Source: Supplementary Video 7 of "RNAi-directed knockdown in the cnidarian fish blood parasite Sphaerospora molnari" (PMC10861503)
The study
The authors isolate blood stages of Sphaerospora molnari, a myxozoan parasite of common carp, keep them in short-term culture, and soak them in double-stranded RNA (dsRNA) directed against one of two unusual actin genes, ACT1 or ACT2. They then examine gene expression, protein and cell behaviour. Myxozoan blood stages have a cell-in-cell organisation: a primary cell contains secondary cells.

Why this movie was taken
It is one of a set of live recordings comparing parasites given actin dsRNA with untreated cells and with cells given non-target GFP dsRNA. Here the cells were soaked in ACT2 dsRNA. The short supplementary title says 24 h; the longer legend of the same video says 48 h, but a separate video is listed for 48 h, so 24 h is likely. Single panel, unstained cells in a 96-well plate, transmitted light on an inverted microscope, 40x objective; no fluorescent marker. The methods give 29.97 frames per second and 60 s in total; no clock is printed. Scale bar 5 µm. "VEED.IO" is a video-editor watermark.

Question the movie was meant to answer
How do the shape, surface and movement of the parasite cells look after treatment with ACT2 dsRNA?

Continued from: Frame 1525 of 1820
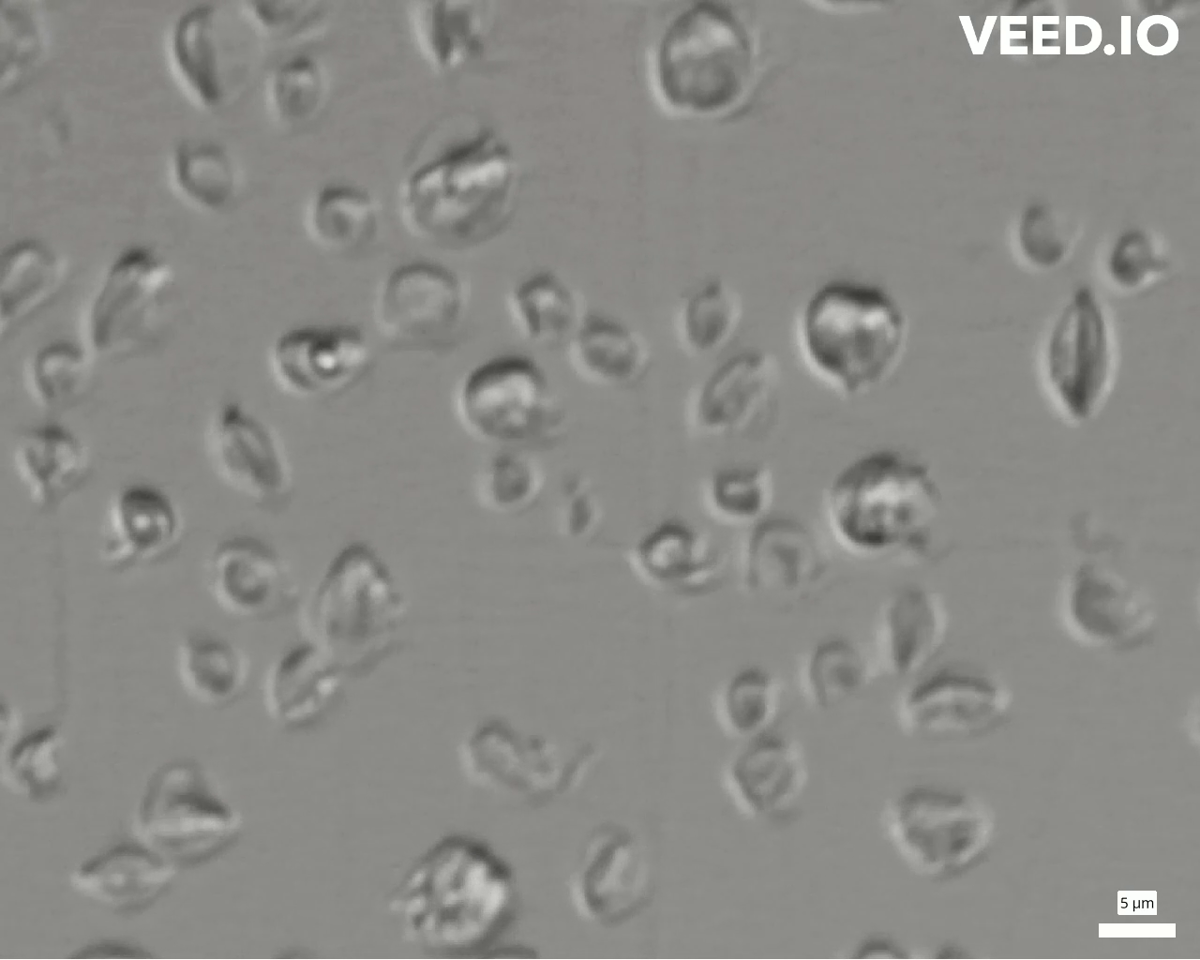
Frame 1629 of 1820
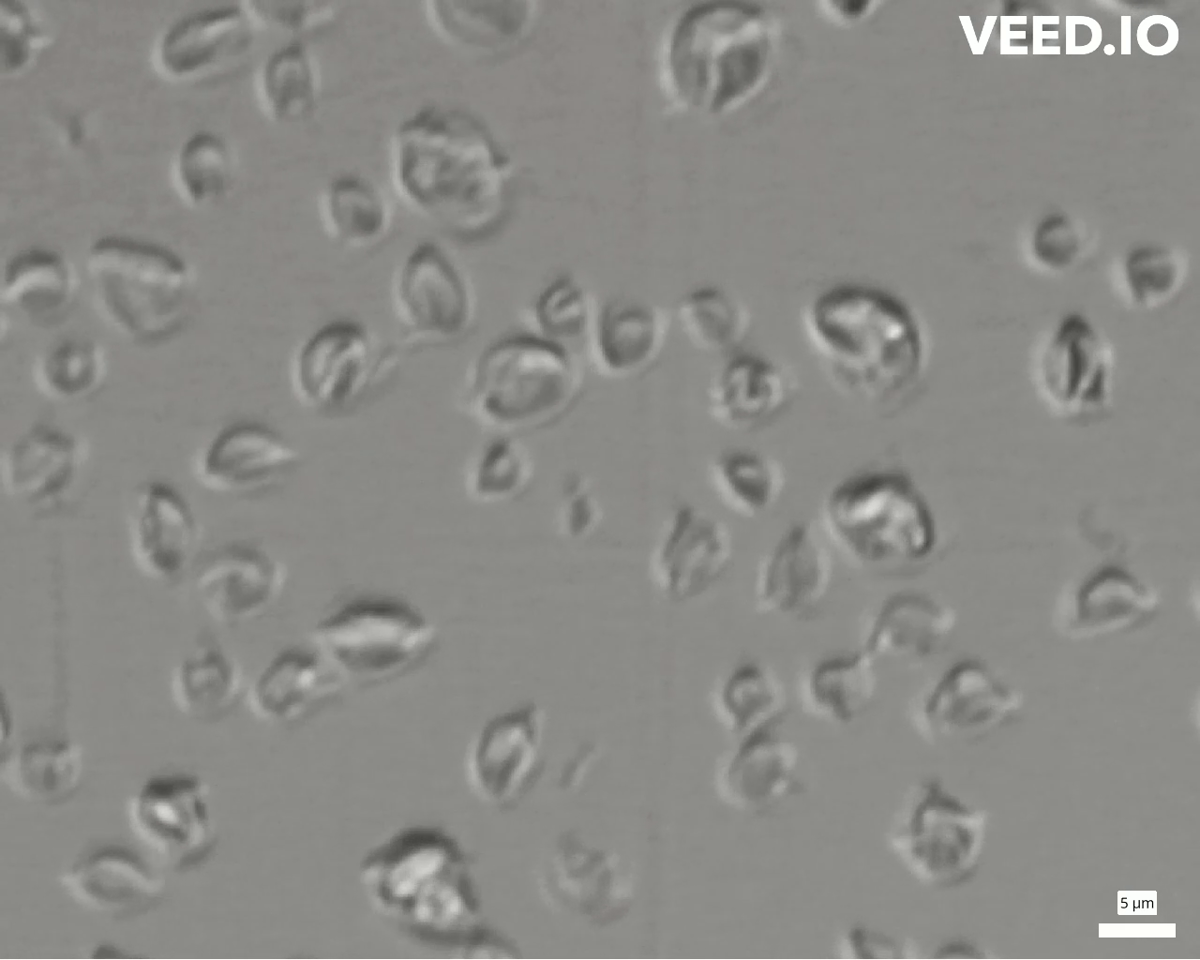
The parasites can hold a projection in one region as well as shift it around the rim. On the upper refractile cell, a thin tail or loop stays on the underside for about 2 s, apart from a brief loss near the start, while the body goes from round to oval to angular. It can be followed in steps of about 0.13 s, so it is held there and is not a fold circling past unseen. It is gone within about 0.2 s, returns beneath the cell less than a second later as a hooked loop, then flattens. A local cortical site that keeps producing folds could explain this.

Its lower neighbour raises spikes at the upper right and has a tail at its lower right about 0.6 s later, then spikes again at the upper right. The leaf-like cell left of this pair spreads, narrows, then contracts within about 0.6 s into a small, jagged body, and is still compact at the end. The far-right spindle goes through a sideways oval and a cross-like, bristled form before narrowing again, so cortical activity accompanies its turning.

Extension, contraction and recovery therefore persist after ACT2 dsRNA. Whether tails this persistent are normal needs the controls.

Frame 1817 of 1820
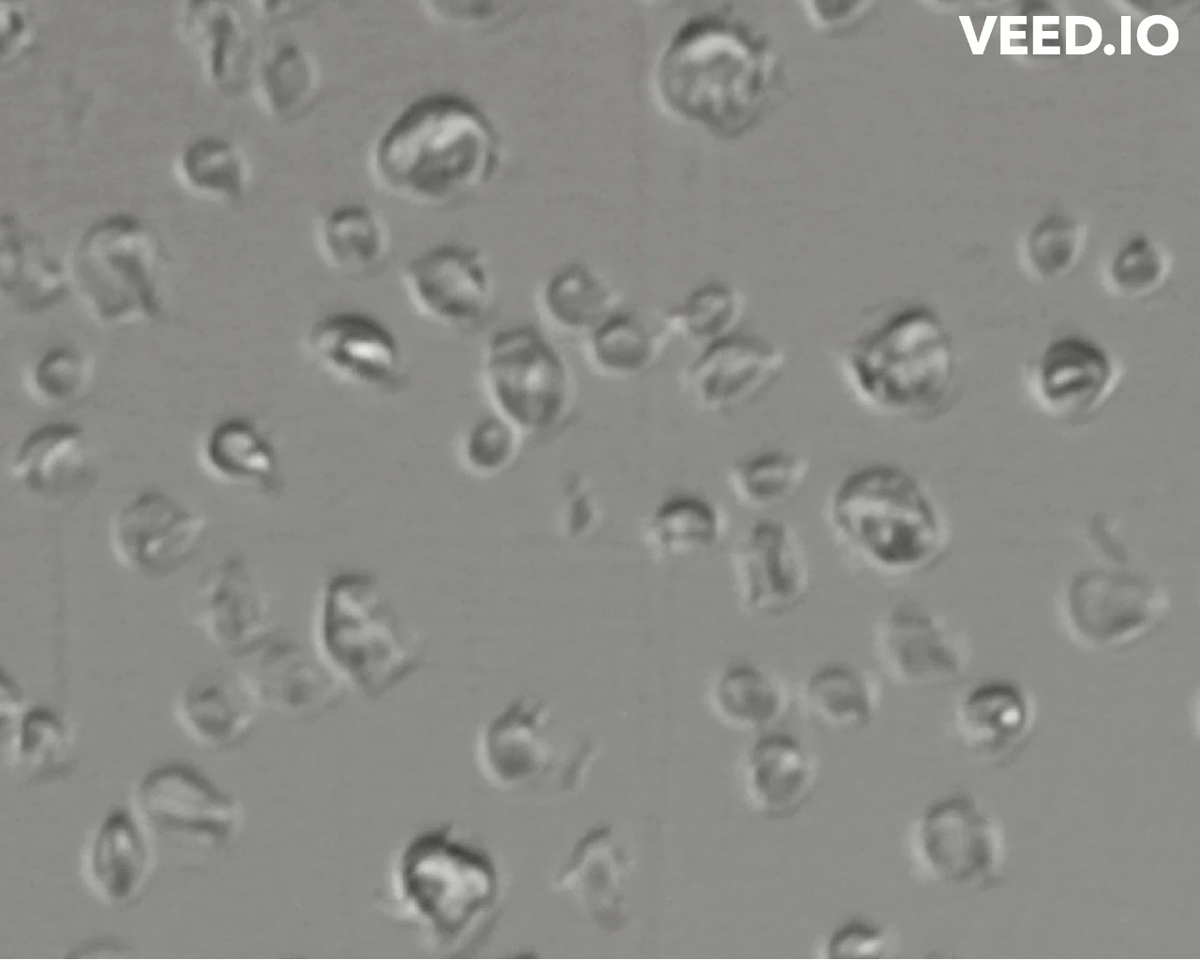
The parasites are as active at the end of the recording as at the start. On the lower refractile cell, a peak on top shifts to the upper right, the right and the underside over about 1.9 s. A new spike then stands at the upper right, vanishes within about 0.15 s, and a corner appears on the opposite side 0.3 s later, followed by a spike beneath. One circling fold does not account for this order, so several short-lived folds are more likely, as described for this species (PMC5159882). Its upper neighbour flattens with its contents in a bright row, then shows two stacked bodies and broadens, again suggesting secondary cells rearranged within a flexible primary cell.

The far-right spindle opens sideways into a pale lens with a central ridge, then is compact about 0.4 s later, so its spindle form is probably partly a folded sheet. The cell beside the fragment folds into a band and reopens as a disc. A pale cell touching a small neighbour separates, so that was contact.

ACT2 dsRNA has not abolished shape change, fine projections or recovery in this minute. Untreated cells recorded at 24 h also put out spikes, tails and folds while staying in place. Incomplete knockdown, persisting protein or other actins could explain the persistence here; subtler defects remain possible.

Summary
*Sphaerospora molnari* blood stages consist of a primary cell that shelters secondary cells. In other work, actin-rich surface folds form and retract within 0.5–1 s and make these parasites tumble on the spot (PMC5159882). ACT2 dsRNA should lower ACT2 transcripts, although older protein may persist.

Parasites began in mixed round, ridged and spindle forms (0 s). By 6 s most were changing outline in place, and a fragment that kept its shape and position argued against fluid motion as the cause. Cells bent and recovered by 19 s. One large cell turned together with a long fold in about 1 s (26–27 s), and another cell raised several projections at once (about 29 s). The upper refractile cell narrowed, then broadened to show rounded inner bodies, probably secondary cells (37–46 s). A cell near the left edge arched into a horseshoe and straightened by 51 s. Activity continued without decline to the end, about 60 s. Many cells stayed close to their starting places; the upper refractile cell ended about 6.5 µm away, roughly its own diameter. Force on a flexible, probably actin-based cortex best explains this, with whole-cell turning.

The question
The movie answers the question for gross behaviour. After ACT2 dsRNA, labelled 24 h in the movie, parasites are round, drop-shaped, spindle-like or folded, and switch among these forms reversibly (frames 565, 1229, 1525). Their surfaces carry spikes, tails, bristles and flaps, which form, shift and retract (frames 837, 941, 1817). They twist, bend and roll vigorously, but travel little. Motility was not abolished and did not decline within the minute.

The untreated 24 h recording shows the same kinds of spikes, tails, folds and in-place turning, and image turnover was no slower here than there. This agrees with the authors' legend, which calls this motility normal. The comparison is coarse: cell density, cell size and contrast differ between recordings, and the same measures did not set apart the ACT1 48 h recording, where the authors report lost axial motility. Subtle defects in fold number, form or speed therefore remain open. Knockdown is not shown here, so persistent ACT2, incomplete knockdown or other actins could all explain the movement.

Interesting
First, folds had no fixed direction. On the upper refractile cell, one fold and the inner bodies turned the same way, the contents by roughly 100–125° in about 1 s (frame 837). On the lower cell, folds shifted one way over the top and then back (frame 941), and turning in the two senses was almost equally frequent over the minute. New folds arising at varied sites could keep changing the turning direction, as described for this species. Confidence is moderate, because only turning in the image plane was measured. Three-dimensional tracking of folds and contents would test it.

Second, the upper refractile cell repeatedly crowded and rearranged its inner bodies as it narrowed (frames 1125–1393, 1817). The primary cell may mechanically stir or squeeze its secondary cells. Rearrangement is fairly certain; squeezing is not, because rolling and focus also change overlap. Membrane and nuclear dyes with fast three-dimensional imaging could separate these.

Third, the far-right cell beside the fragment repeatedly hooked, folded and opened into a pale disc (frames 1033–1525, 1817). This suggests a recurring bending cycle in a thin, sheet-like body. Confidence is moderate. Contour analysis would test its periodicity, and acute actin inhibition its dependence on filaments.

